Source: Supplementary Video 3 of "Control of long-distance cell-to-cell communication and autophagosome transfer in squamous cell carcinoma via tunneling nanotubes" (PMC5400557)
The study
The authors culture cell lines derived from human head and neck squamous cell carcinomas (SCC) and study tunneling nanotubes (TnTs), thin membrane tubes that can link separate cells above the culture surface. They ask how such tubes arise, what they contain and what controls them.

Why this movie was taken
It belongs to a set of three time-lapse recordings, one per cell line, made to follow living cells and the connections between them. From the file order this one is probably the SCC42B line; SCC38 or SCC40 cannot be fully excluded, as the frames carry no cell-line label. No drug or genetic change is mentioned for it. It is a single greyscale panel that looks like phase contrast, with no fluorescent marker, so colours report nothing. Scale bar 50 µm (printed). There are 68 frames; no clock is printed, and the frame interval and total duration are not stated for this movie.

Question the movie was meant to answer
How do cells and the contacts between them change over time, and if thin connections between cells are seen, how do they arise and what becomes of them?

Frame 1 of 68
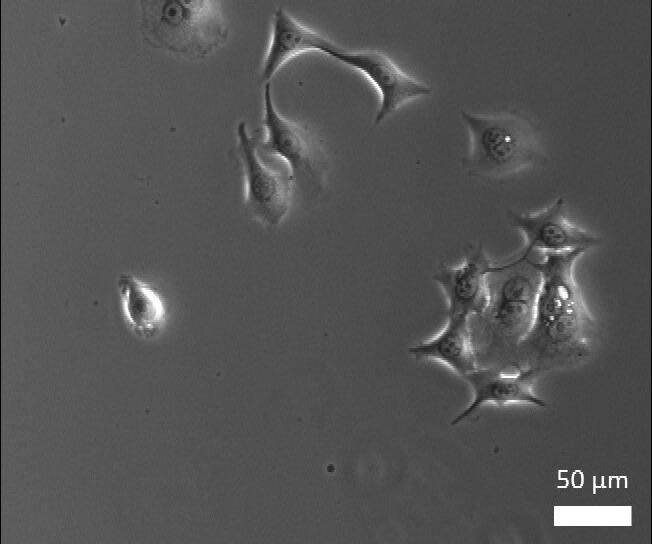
These are squamous carcinoma cells of epithelial origin, seeded sparsely enough that some crawl alone while others hold together in an island. Such cells spread by actin-driven lamellae, pull on their substrate and neighbours through actomyosin, and in epithelia generally adhere through cadherin junctions. Thin links between cells can arise when touching cells move apart and draw out a shared membrane strand, when a protrusion reaches another cell, or as a bridge left after division. The movie can help separate these origins, but without markers it cannot show what a strand contains or whether it is open at both ends.

At the start, the cells are in mixed states. In the island, angular, tensed cells surround flatter, well-spread ones, including two closely apposed nuclei that could belong to one binucleate cell or two neighbours. A fine dark strand, roughly 30 µm long, links two peripheral cells and forks toward a vacuolated third. It curves along the flat central cell, so it may be that cell's taut free edge rather than a suspended tube. Elsewhere, two cells share a tapered bridge, probably drawn out by separation or left from division; the right-hand cell of a nearby pair already points a slender tail, about 25-30 µm long, whose tip meets the tail of a bridged cell. A compact, phase-bright cell is poorly spread. One frame cannot show how any of these links formed.

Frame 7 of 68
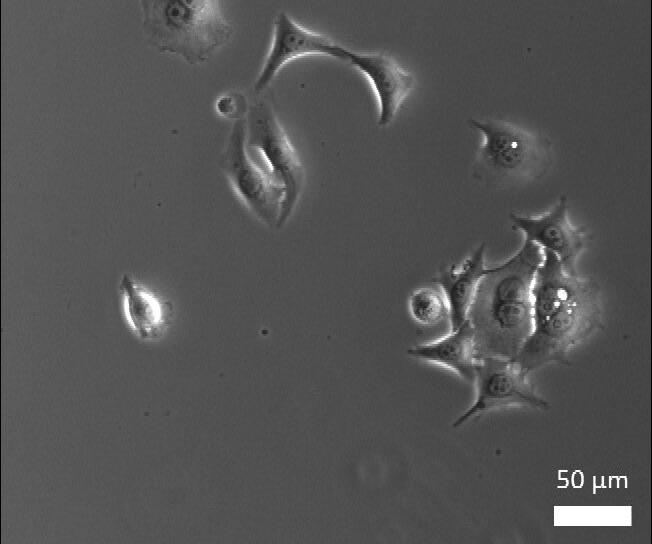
The cells are remodelling their edges while mostly holding position, and the island is closing its internal gaps. The flat central cell advances beneath the fine strand and reaches the upper cell, so much of the strand's two-cell span now reads as that cell's taut, concave margin, while its fork survives only as a fainter line across the new lamella. This favours the free-edge reading over a suspended tube, though the cell could equally have spread along a pre-existing strand. Actin-driven spreading probably fills the gap, with contractile tension keeping the margin curved.

In the nearby pair, the right cell withdraws its slender tail from the bridged cell's tail by frame 4, ending that contact without a visible thread, and then spreads a broad lobe back toward the same place. The two cells press together, lengthen side by side and enclose a narrow gap. The tapered bridge persists while its outer cell withdraws a pointed tip and forms a broader edge.

A round cell drifts in out of focus and comes into focus against the island, and a smaller round body settles by the pair. Both arrive from the medium, so neither is a resident cell rounding for division.

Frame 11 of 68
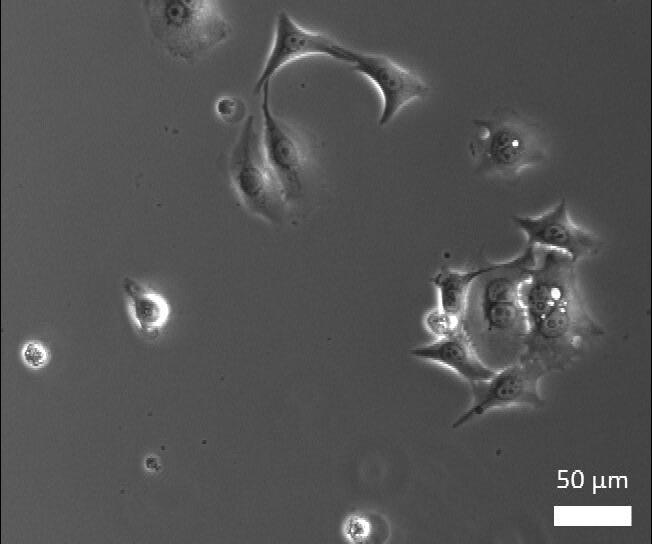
The cells are shifting contacts by protruding on one side while withdrawing on another, and one new thin process appears. In the pair, the right-hand cell retracts its lower tail and closes the gap beside its neighbour, then spreads a faint lamella on its outer, lower side. Its once-broad upper end narrows by frames 10–11 into a slender process alongside the tail of a bridged cell. That end already lay near the tail, so narrowing of existing cytoplasm fits better than a fresh filopodium. Whether the two membranes join cannot be seen.

In the island, the lower-left cell extends to the bottom cell, and the phase-bright cleft beside the flat cell shortens, probably as lamellae meet. The strand persists along the flat cell's curved margin, though a process from the left cell may contribute. The flat cell's two nuclei stay paired with no visible border, favouring a binucleate cell.

The older bridge also holds while its outer cell extends outward again. The arriving round cell lodges between two peripheral cells without spreading.

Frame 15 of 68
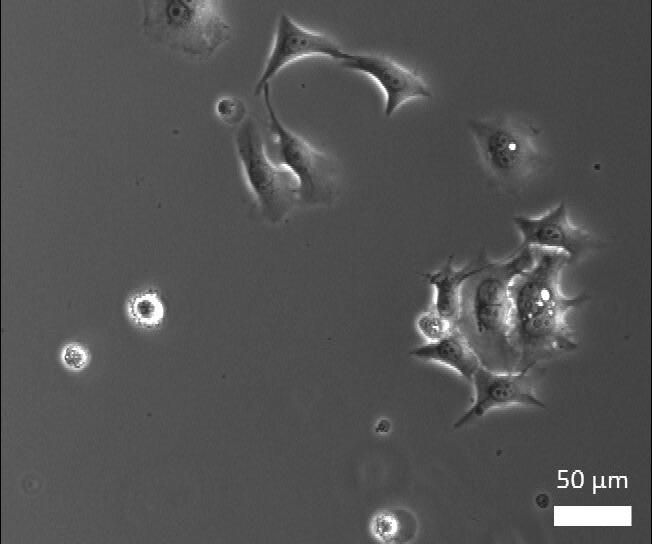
Contraction now dominates in several cells, most abruptly in the solitary phase-bright cell. It keeps a process and spread foot through frame 14, then by frame 15 is a bright sphere with a ragged fringe. Such rapid loss of adhesion fits mitotic rounding, with retraction fibres as the fringe; detachment or early death is also possible, and no chromosomes are resolved.

The pair separates along its middle as the left cell withdraws and broadens its upper tail, while their lower edges stay close. The right cell's body shifts outward, but its slender process remains beside the bridged cell's tail, so its tip is probably anchored and the process is being kept under tension.

In the island, the vacuolated cell pulls back its outer margin, leaving pointed processes, and the flat cell narrows. The bright cleft between them persists and lengthens, weakening the earlier suggestion that it was closing. The older bridge does not break, but it opens into two parallel processes with offset ends, so it may be two cells' overlapping arms rather than one shared tube.

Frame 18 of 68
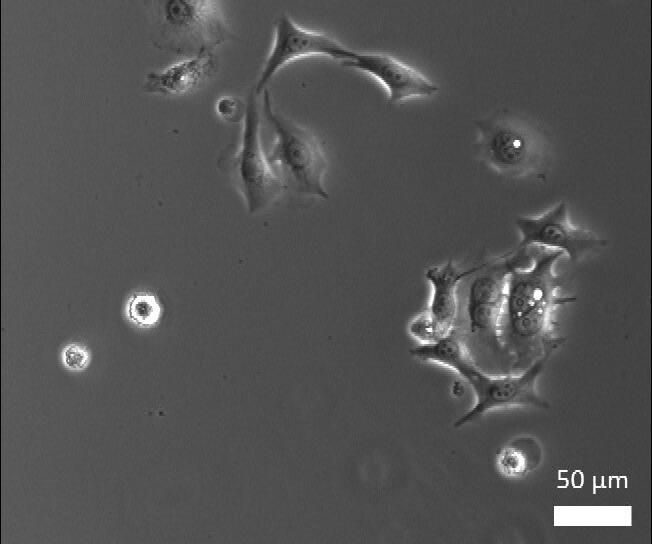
The cells keep trading attachments, and the pair exchanges roles at the bridged cell. The left cell narrows its upper end and reaches the bridged cell's tail by frame 17, probably by protruding and then pulling taut. The right cell's slender process thickens instead of drawing out into a thread, its tip still nearby, while its broad lower lamella collapses into a pointed tail. This is contact made by extension, though membrane fusion cannot be judged.

In the island, the vacuolated cell withdraws its outer edge further, leaving thin spikes that look like retraction fibres. The bottom cell sends a thick arm up to that cell's lower corner. The strand from the upper-left cell stands out again as a discrete line toward the top cell, so my free-edge reading is less secure.

The solitary cell stays round without dividing, still compatible with mitosis but not proof of it. The older bridge persists. The ragged cell below the top-edge cell drifted in too fast to have crawled.

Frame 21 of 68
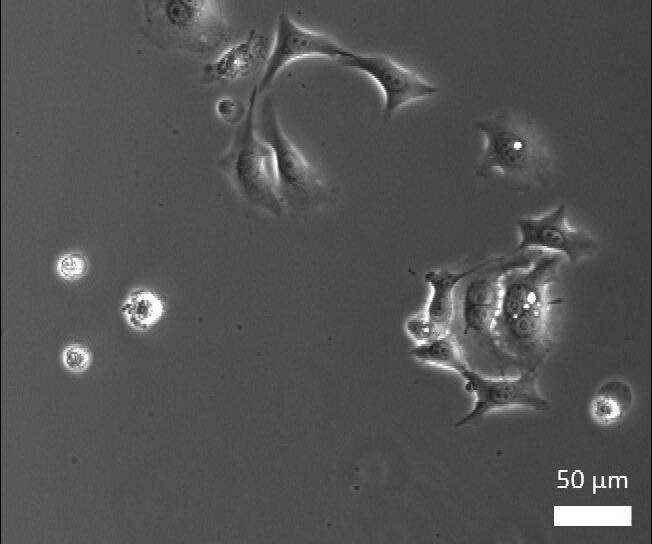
The vacuolated cell has switched from withdrawal to spreading. It fills in around its outer spikes, pushes a thin lamella down toward the bottom cell and advances at its upper end toward the top cell. Its bright border with the flat cell bows and lengthens, so these cells remain distinct. Meanwhile the bottom cell draws back its thick arm, which narrows by frame 19 and shrinks to a stub with only a faint, short line at its end by frame 21, so this contact is being lost by retraction. The upper-left cell's strand persists, but neighbouring margins crowd it.

The solitary round cell starts blebbing on one side by frame 19 and stays ragged. Pressure-driven blebs can accompany late mitosis, but with no furrow visible, apoptosis is now at least as likely.

In the pair, the right cell reshapes both ends: a broad lamella replaces its pointed lower tail, and its slender upper process spreads into a faint wedge whose tip stands a few micrometres clear of the bridged cell's tail. That process therefore ends by spreading, and a slit opens between the two bodies. The left cell's tail thins and curves yet holds beside the bridged cell, consistent with an anchored process under tension. The older bridge also survives as its outer cell extends a downward point.

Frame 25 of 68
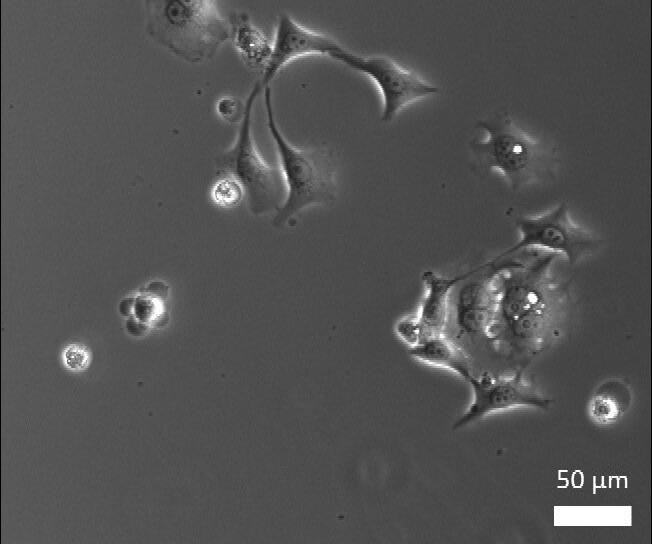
The solitary round cell now looks to be dying: its small blebs swell by frame 25 into several large, smooth blisters around a compact core, and no furrow appears. This weakens my mitotic reading and fits apoptotic blebbing, where contractility drives membrane off a weakened cortex, though secondary swelling is possible.

In the pair, the right cell makes a second slender process. The wedge at its upper end narrows through frames 22-24 into a dark process roughly 40 µm long, while its body spreads outward and regrows a lower tail. The tip edges back up to the bridged cell's tail, where the left cell's tail also converges, so collapse of the wedge's sides with a short re-extension fits better than outgrowth of a new filopodium. A floating round cell lodges against the left cell by frame 24, and the granular cell that drifted in at frame 18 settles against the bridged cell's margin and then slides up between it and the top-edge cell.

In the island, the upper-left cell's strand stands out as a straight line to the top cell, separate from the flat cell's upper margin. That favours a taut process over my free-edge reading. The bright cleft breaks into pockets, probably as neighbouring membranes meet in places. The older bridge persists.

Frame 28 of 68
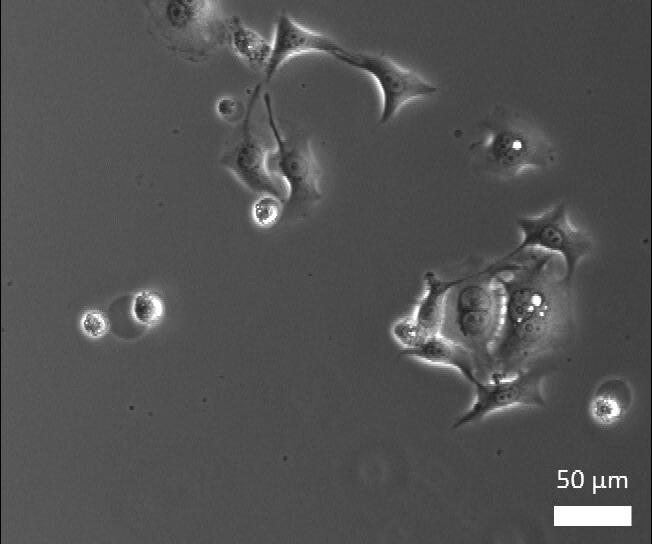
The solitary round cell is probably failing osmotically: its separate blisters give way to two by frame 26, then one large, pale balloon beside a compact, granular core. Small apoptotic blebs can retract, but this enlarging, clear balloon suggests water entry and loss of cortical support. Blebbing followed by ballooning is how secondary necrosis appears in other cultured cells (PMC5216131), though nothing here reports membrane damage. No furrow appeared, so division is now unlikely. The neighbouring round cell touches the balloon only by drifting in.

In the pair, the right cell's slender process shortens slightly, to roughly 35 µm, as its body shifts back, and its slightly knobbed tip stands clear of the bridged cell's tail. That weakens any anchored-tip reading; this looks like a free, withdrawing process. Lower down, the two bodies regain contact around a bright pocket, while the lodged round cell moves along the left cell's margin to its lower tip, carried or rolling.

In the island, the cleft's pockets realign into a straight, beaded seam, probably many small contacts separated by gaps rather than progressive sealing. The strand and older bridge persist.

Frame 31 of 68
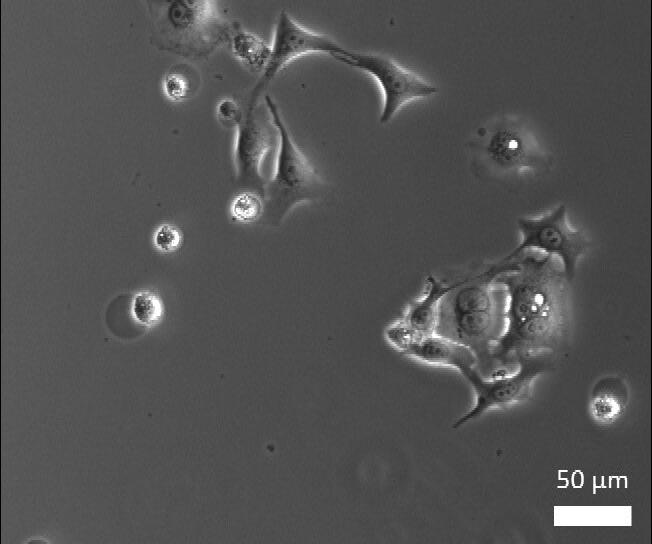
The pair is trading sideways spread for length. The left cell withdraws its outer lamella and becomes a spindle whose upper tail now runs, broad and without a visible break, into the bridged cell's tail. Thin contact has thickened as cytoplasm moved or spread into it, although overlapping membranes would look the same. The right cell's process broadens at its base for a frame, then the cell body narrows and its lower margins become concave and taut. The process stays slender and about as long as before, with no clear attachment at its tip, so the cell keeps a free extension rather than a link, and nothing here marks it as a nanotube.

In the island, the beaded seam widens into a scalloped gap by frame 31, probably as tension parts small contacts; the upper strand persists. The older bridge again opens along a pale slit, in keeping with two overlapping processes rather than one tube.

The ballooned cell stays swollen and does not re-spread, supporting death. Its round neighbour drifts away, confirming passive contact, and another blistered cell floats past.

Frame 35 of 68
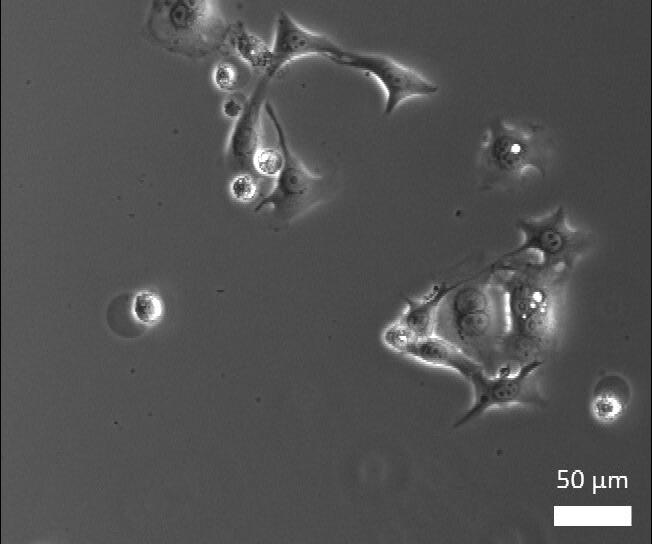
The pair is separating by polarised retraction. The left cell withdraws its lower end and packs into a compact, dark spindle hanging from the bridged cell's tail, so that upper contact now seems to be its main attachment and bears load without thinning to a thread. The right cell pushes a foot beneath it by frame 33, pulls it in to a narrow point by frame 35, and spreads a lamella on the opposite side. Its upper process stays slender and free-tipped.

The lodged round cell moves up into the gap between them while the dead cell's former neighbour drifts into its place. Neither spreads, so passive transport still fits.

In the island, the scalloped gap smooths into a straight, narrower cleft as its small contacts are lost, probably under tension. The vacuolated cell draws in its outer and lower lamellae, leaving the bottom cell's arm as a dark point. The strand and older bridge persist.

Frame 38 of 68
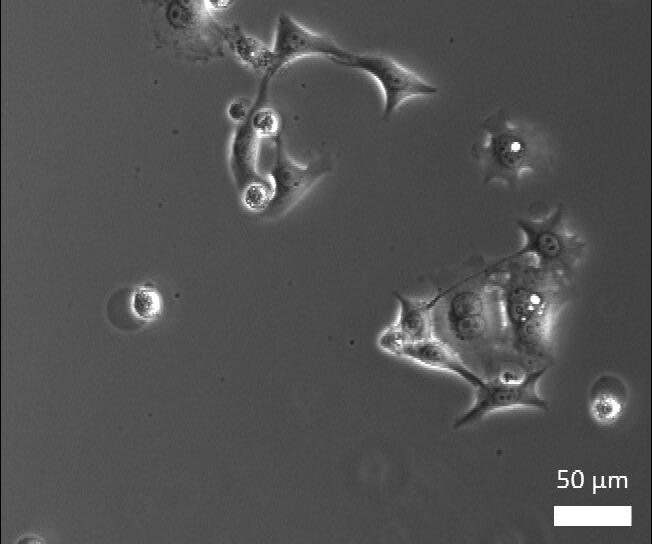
The upper-left island cell is stretching its link to the top cell into a thin intercellular thread. The two cells' nuclei lie about 100 µm apart, against about 65 µm at the start and 90 µm at frame 25, as the upper-left cell pulls its body back and raises a separate short point. Over the same time the tapered arm at its base narrows, leaving by frame 38 a dark, nearly straight line about 70 µm long, with small thickenings near its base. Withdrawal with both ends held explains this better than fresh outgrowth, and matches the cell-dislodgement route proposed for nanotubes in other work (PMC13237313). The flat cell's faint, ruffled lamella now extends past the line, so my early reading of the strand as that cell's free edge no longer fits. Whether its lumen is continuous or it touches the substrate remains unknown.

In the pair, the separation reverses: the left cell re-extends its lower end toward the right cell, while its upper tail slims but holds. The right cell pulls in its lower point and shortens its slender process, whose tip is now hidden by the round cell carried up the gap. The two cells enclose a space again.

The island's cleft dims and becomes irregular, probably as membranes touch again; the older bridge persists.

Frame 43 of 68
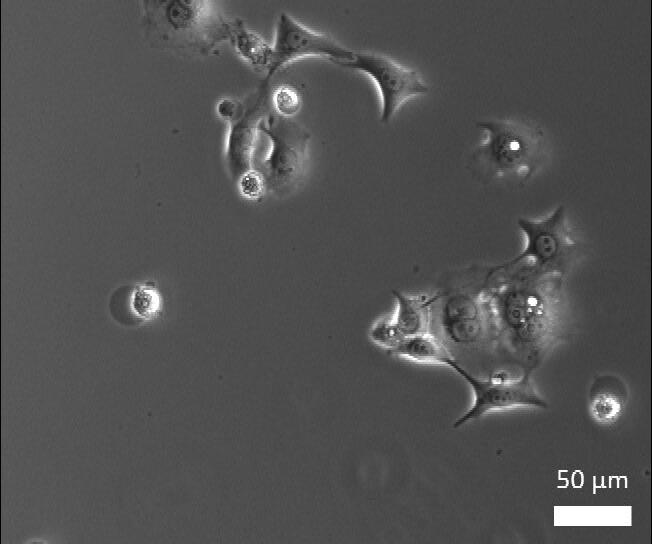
The cells are shifting from tension toward spreading, and the right cell of the pair dismantles its slender process instead of making a lasting link. As the round cell drifts clear, the process is seen reaching close to where it had sat, but it kinks by frame 40, curls into a knobbed loop and shrinks to a stub by frame 43. Such buckling suggests that tension was lost before the membrane was taken back. Meanwhile that cell rounds out into a broad, flat lamella, and the left cell flattens while its upper tail still meets the bridged cell.

In the island, the long thread fades but is not clearly cut. Both ends remain at frame 43 and a faint line can still be traced between them, across the middle where the flat cell's lamella has spread. Thinning or masking by that lamella would both do this; no recoil is visible. The cleft fragments as the vacuolated cell spreads outward and the two margins meet again.

The older bridge now shows an outlined, tongue-like end within it, strengthening the overlapping-processes reading. The dying cell's clear balloon, stable while it was largest, is shrinking, by leakage or by turning behind the core.

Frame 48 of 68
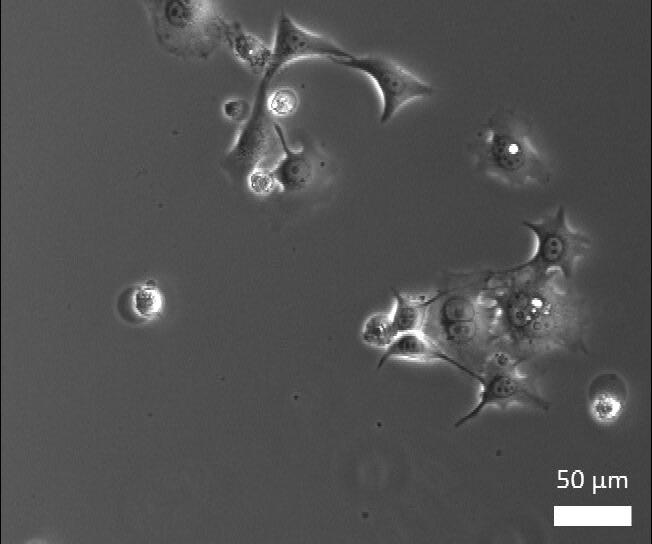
The right cell of the pair is re-polarising and makes a third slender process soon after withdrawing the last. It draws its upper margin into a broad wedge by frame 45, which narrows to a process about 20-25 µm long by frame 46, while the cell body compacts and a very thin lamella fans out on the opposite side. Side margins collapsing around a held tip explain this better than fresh outgrowth. The tip ends beside the left cell without resolved fusion. That cell spreads a wedge-shaped lower end but keeps its upper tail taut to the bridged cell.

In the island, the long thread can be followed as a faint line across the flat cell's lamella until about frame 46; by frame 48 its middle cannot be told from the lamella around it, leaving a short point on the upper-left cell and a tapered arm on the top cell. This favours gradual loss of the thread, although masking remains possible. The lower-left cell is meanwhile making another link of the same kind: its once-broad arm to the bottom cell has narrowed to a thin, straight strand with both ends held. It also puts out a new free point by frame 48.

The older bridge narrows but holds.

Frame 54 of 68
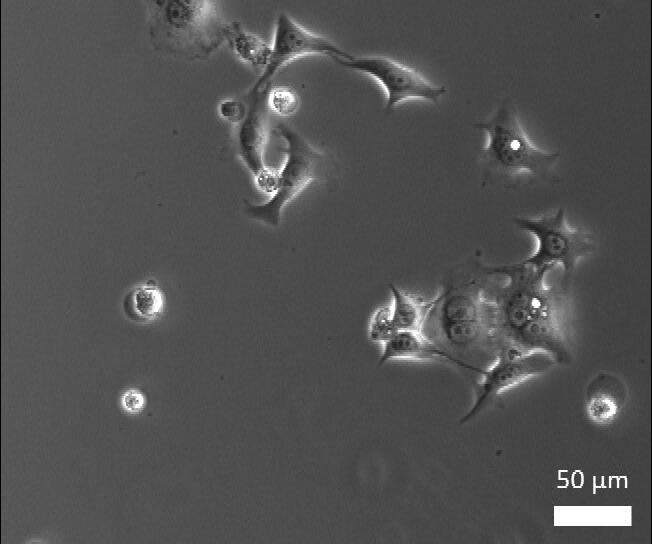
Several cells are again drawing in flat lamellae and lengthening along taut edges, and the right cell of the pair abandons its third slender process. That process holds through about frame 52, while the cell's thin lamella gathers into a lower foot. By frame 53 it has widened into a curved lobe, and the cell ends up elongated between this lobe and a flared foot. The process therefore ended by spreading into the cell, without the kinking and curling seen in the one before. The left cell retracts its lower wedge into a spindle but stays joined to the bridged cell's tail. The older bridge also survives its outer cell's change to a spindle.

In the island, the vacuolated cell pulls its outer margin taut, and a rounded gap opens beside the top cell. The bottom cell lengthens toward the vacuolated cell's lower corner, probably making contact there. The lower-left cell's strand to the bottom cell stays straight and thin, consistent with tension. Fine cross-links mark the old cleft, probably small contacts. The long thread does not return; a short dark fragment lies alone over the flat cell by frames 52-54, possibly a remnant of it, though loose debris would look the same.

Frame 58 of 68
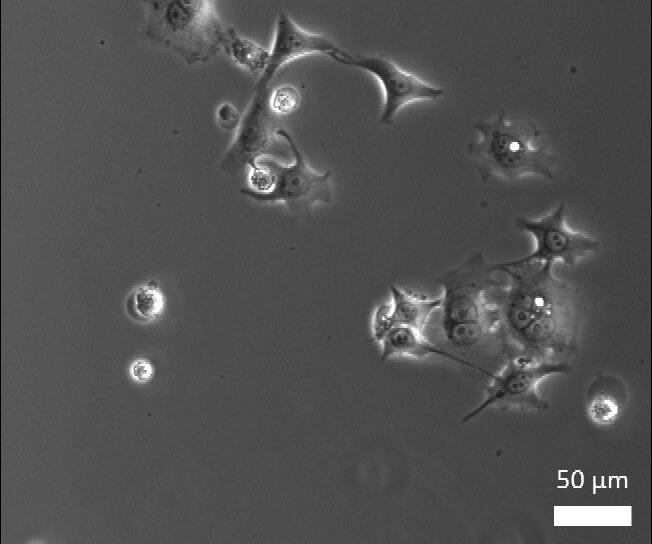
The right cell of the pair is re-polarising again and makes a fourth slender process from cytoplasm it already had. As its body rounds and spreads a thin lamella outward, the curved upper lobe narrows from about frame 56 into a hooked process roughly 25 µm long, its tip free of any clear contact. The lower foot thins into an arm beneath the lodged round cell. Margin collapse around a held tip again fits better than fresh outgrowth. The left cell draws its lower end into a short strand beside that round cell, then spreads a broad lamella past it; its upper tail stays joined to the bridged cell.

In the island, the vacuolated cell spreads and the gap beside the top cell narrows. The bottom cell shifts away and spreads its lower side, while the lower-left cell's strand lengthens by roughly 5-10 µm, to about 45 µm, without breaking. This supports stretching of an existing contact, though a faint lamella edge runs just outside the strand, so it may lie over a cell sheet rather than hang free, and its continuity is unresolved. The older bridge persists as its outer cell becomes triangular.

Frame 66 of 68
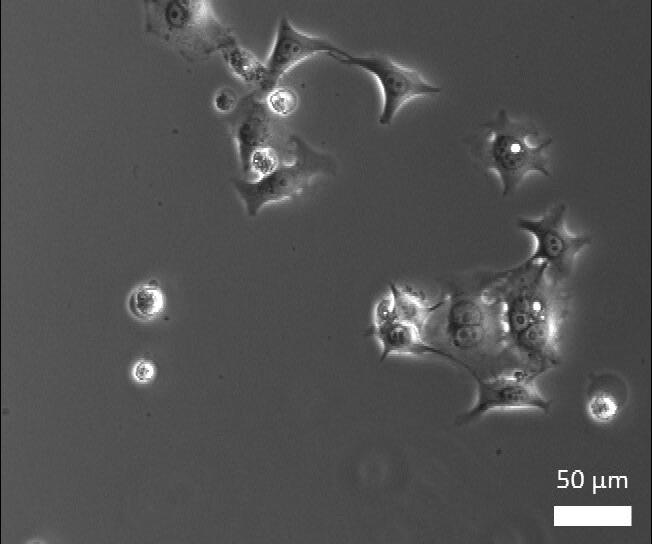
The right cell of the pair absorbs its fourth slender process. The process still hooks over the lodged round cell at frame 59, but by frame 62 a broad lamella encloses that space, and by frame 66 the cell is elongated between this lamella and an opposite foot. As with the third process, it ends by spreading into the cell, making it a reversible shape change rather than a lasting link. The left cell shortens, and its upper tail flattens into a faint sheet near the bridged cell's tail, so that contact is less certain.

In the island, the bottom cell withdraws its long lower arm and broadens sideways. The lower-left cell's strand bends from straight to a smooth arc running into the bottom cell's concave edge, as the faint lamella edge outside it draws back to meet it. Merging with that taut margin is likely, so the stretching reading is less secure. The vacuolated cell pulls in its outer lamella while its cleft brightens and straightens, consistent with contraction. The older bridge persists.

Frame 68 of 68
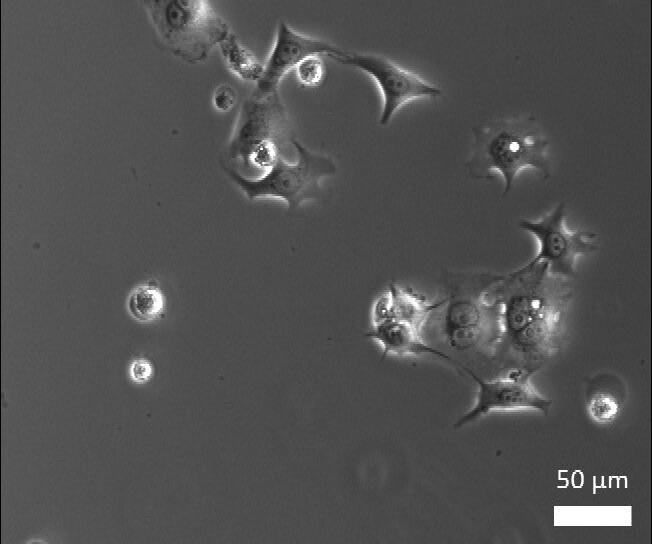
The cells end the movie spreading more than pulling. The left cell of the pair re-expands its flattened upper part into a broad lamella that meets the blunt tail of the bridged cell, so the contact I called less certain at frame 66 was probably kept, as a sheet rather than a thread. The right cell withdraws its pointed lower foot and sends a thin tip around the lodged round cell toward the left cell, while spreading lamella on its opposite side. The isolated vacuolated cell fills in between its upper spikes, most likely by actin-driven protrusion, keeping one lower spike. The other round cell only drifts along the bridged cell's margin.

In the island, the lower-left strand still arcs to the bottom cell, and the cleft remains beaded. The older bridge outlasts every other link. Over the movie, thin processes arose mostly by narrowing of existing cytoplasm under tension and usually ended by retraction or spreading; open-ended continuity was never shown.

